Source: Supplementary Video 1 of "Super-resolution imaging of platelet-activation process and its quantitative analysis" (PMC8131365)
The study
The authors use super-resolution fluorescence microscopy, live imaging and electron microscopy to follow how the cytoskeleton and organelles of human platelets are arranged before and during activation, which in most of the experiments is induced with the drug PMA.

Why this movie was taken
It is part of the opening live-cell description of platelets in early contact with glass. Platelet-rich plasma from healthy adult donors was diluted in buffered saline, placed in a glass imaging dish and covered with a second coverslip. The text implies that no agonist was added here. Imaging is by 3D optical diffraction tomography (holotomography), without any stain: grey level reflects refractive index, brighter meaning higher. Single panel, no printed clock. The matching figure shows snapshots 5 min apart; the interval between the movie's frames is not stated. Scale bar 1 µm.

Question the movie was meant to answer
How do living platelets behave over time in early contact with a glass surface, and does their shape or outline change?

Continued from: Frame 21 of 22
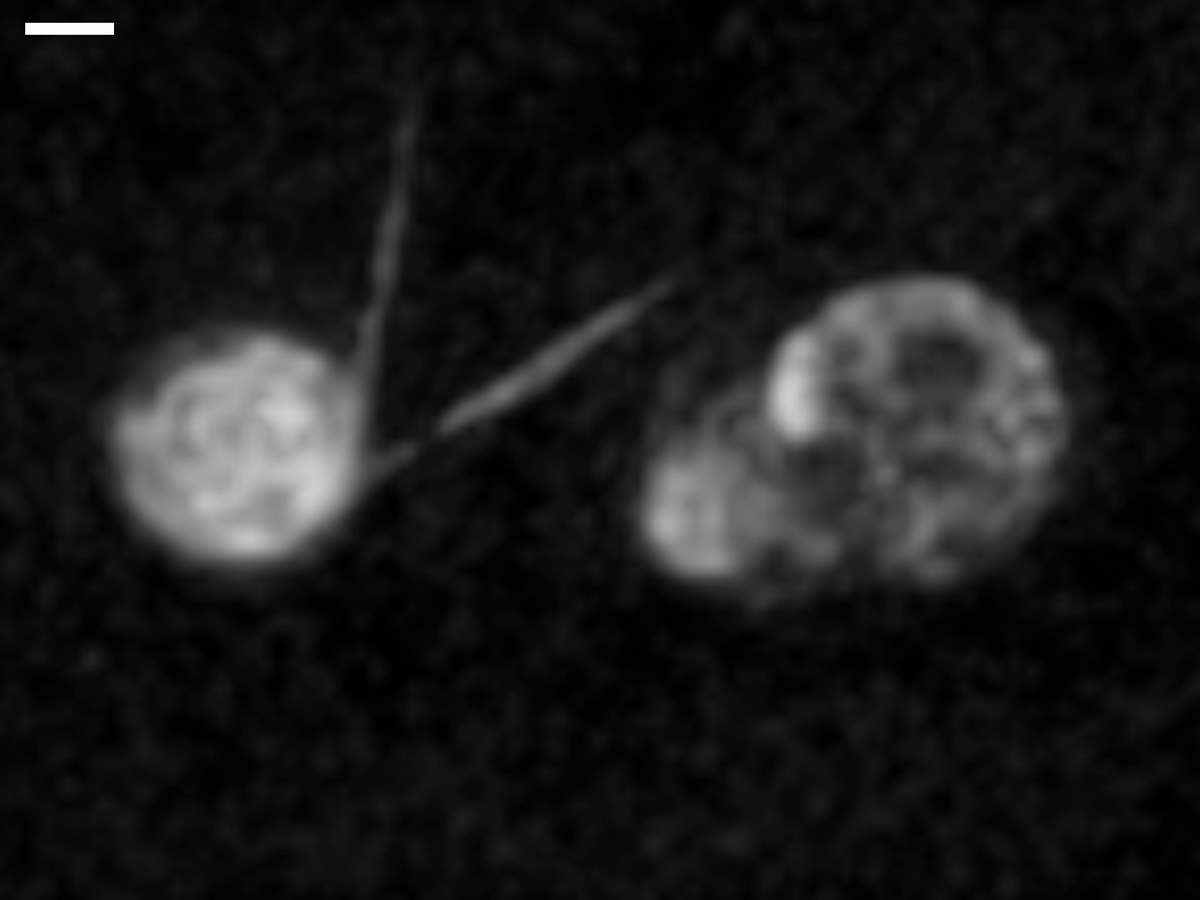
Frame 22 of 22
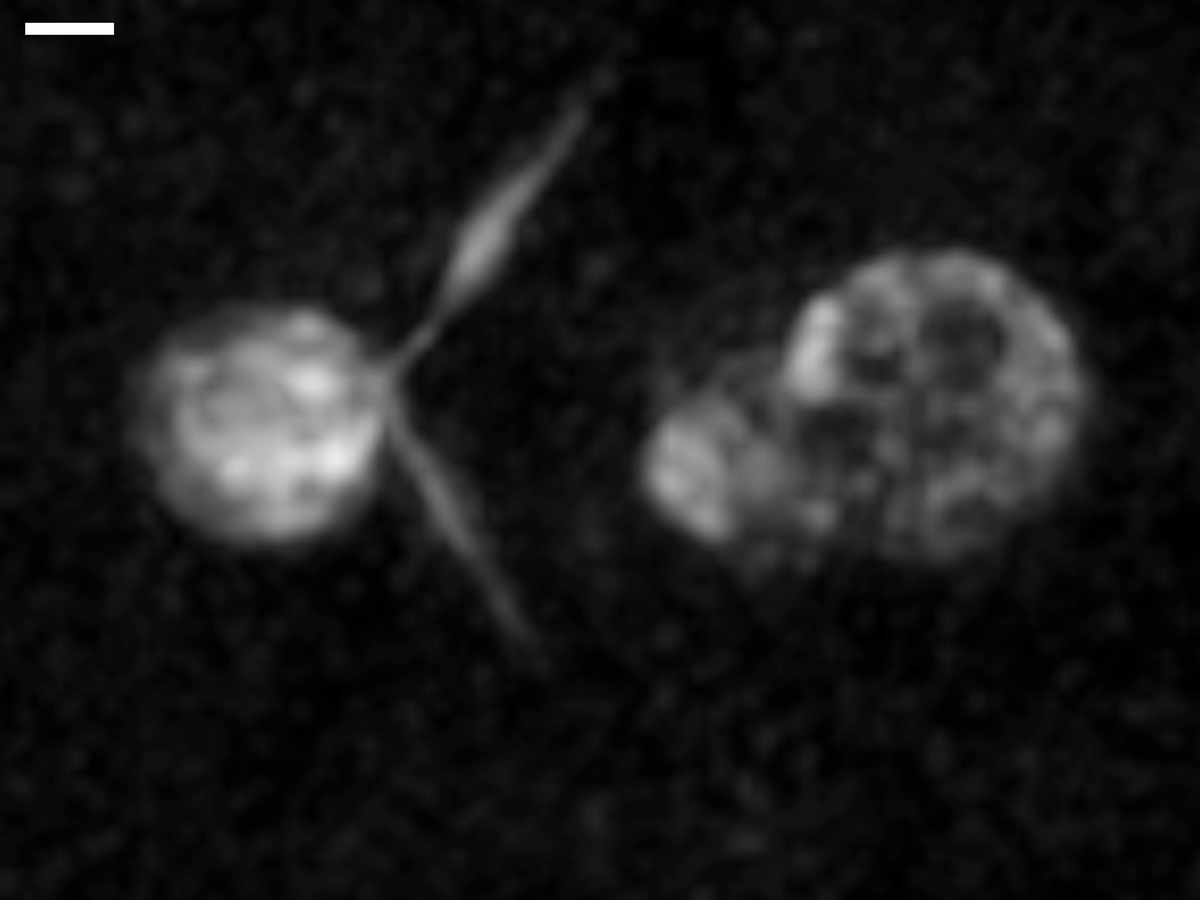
By the end of the movie, the isolated platelet still has two filopodium-like processes and has not spread, so its response in this imaged section is shape change without a lasting lamella. The processes now stand about 110° apart, reaching roughly 4.2 and 3.5 µm from one low-index nub. One has a thin neck and a spindle-shaped swelling about 1.75 µm from its root, where the lower process was densest in the previous frame. It is probably that process, swung by just over 20° and now thicker, about 0.5 µm instead of 0.3. Cytoplasm or membrane collecting there could cause this, as could better focus. The other process then either swung by about 140° or is a new one entering the plane. The root shifted about 0.6 µm along the edge while the main dense spots barely turned.

The body, about 2.8 µm across, has lost about a fifth of its early contrast in this section, most strongly in a widened low-index margin on its far side. Dilution, loss of content or tilt could explain this, and central organelle gathering is not established.

The neighbour's low-index pockets have widened, and its lobe now sits 3.2 µm from the body's centre. The cells again moved only with the field.

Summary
Platelets circulate as compact discs. In other work, surface contact engages integrins, and actin assembly then drives filopodia, lamellipodia and spreading; platelets first probe the surface with transient filopodia (PMC7281675). The frame interval is not stated, so times are frame numbers.

The isolated platelet began nearly round, about 2.8 µm across (frame 1). In frames 2-8 it turned over points, folds and thin, low-index membrane, probably by local actin assembly and retraction. A filopodium-like process appeared in frame 9 and was mostly out of plane in frame 11. Two processes were visible from frame 12 and shared a root or nearly so from frame 13. They reached about 4 µm and swung freely, ending about 110° apart in frame 22. The body stayed about 2.5-3.3 µm wide, without clear spreading or central organelle gathering, but its section lost about a fifth of its contrast, mainly after frame 10.

The larger neighbour kept its form until about frame 11. Its lobe then moved from 2.6 to 3.2 µm from the body's centre, and its low-index pockets widened. The large jumps of both cells match those of a platelet in the study's companion movie, so the stage probably moved. Relative to each other the cells shifted at most about 0.5 µm per frame, and less later, while a third, small platelet left within a few frames. Some attachment is therefore likely, though its strength is unknown.

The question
Yes, the outline changes, and it does so repeatedly. The isolated platelet goes from nearly round (frame 1) to angular with thin membrane (frames 2-8), then extends long processes (frames 9-22) while its body mostly rounds up again. Its neighbour changes later and more slowly.

The movie answers the question partly. Shape change is clear, but tilt or a shifted imaged plane could explain some of the brief folds and disappearances. Glass as the trigger is not shown: contact is not visible, handling or plasma factors could contribute, and there is no non-adhesive control. Only one isolated platelet is followed, and the rate is unknown.

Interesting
1. Two processes share one root yet pivot separately, while dense spots inside the body hardly turn. One carries a swelling at the same distance from its root in frames 21 and 22. They may be free filopodia that search for partners. I am fairly confident about the swinging, less about their identity or the swelling. Live actin and membrane labelling with fast volumetric imaging, with and without an actin inhibitor, would test this.

2. Long processes form without spreading as the body's section loses density. Adhesion may be too weak to support lamellipodia, or the movie may end too early; the density loss could be swelling in depth, secretion or a shift of the imaged level. Confidence is moderate for the change, low for its cause. Whole-cell volume and dry mass from the full tomograms, with a granule-release marker, would separate these. Compare fibrinogen-coated and passivated glass, with integrin αIIbβ3 blockade.

3. The neighbour's pockets widen as its lobe swings outward. They could be dilated open canalicular system, vacuoles or gaps between joined platelets that are coming apart. The change is clear, but its identity is a guess, and turning in depth could add to it. A membrane-impermeant fluid dye would show whether the pockets open outside, and correlative electron microscopy would resolve their boundaries.

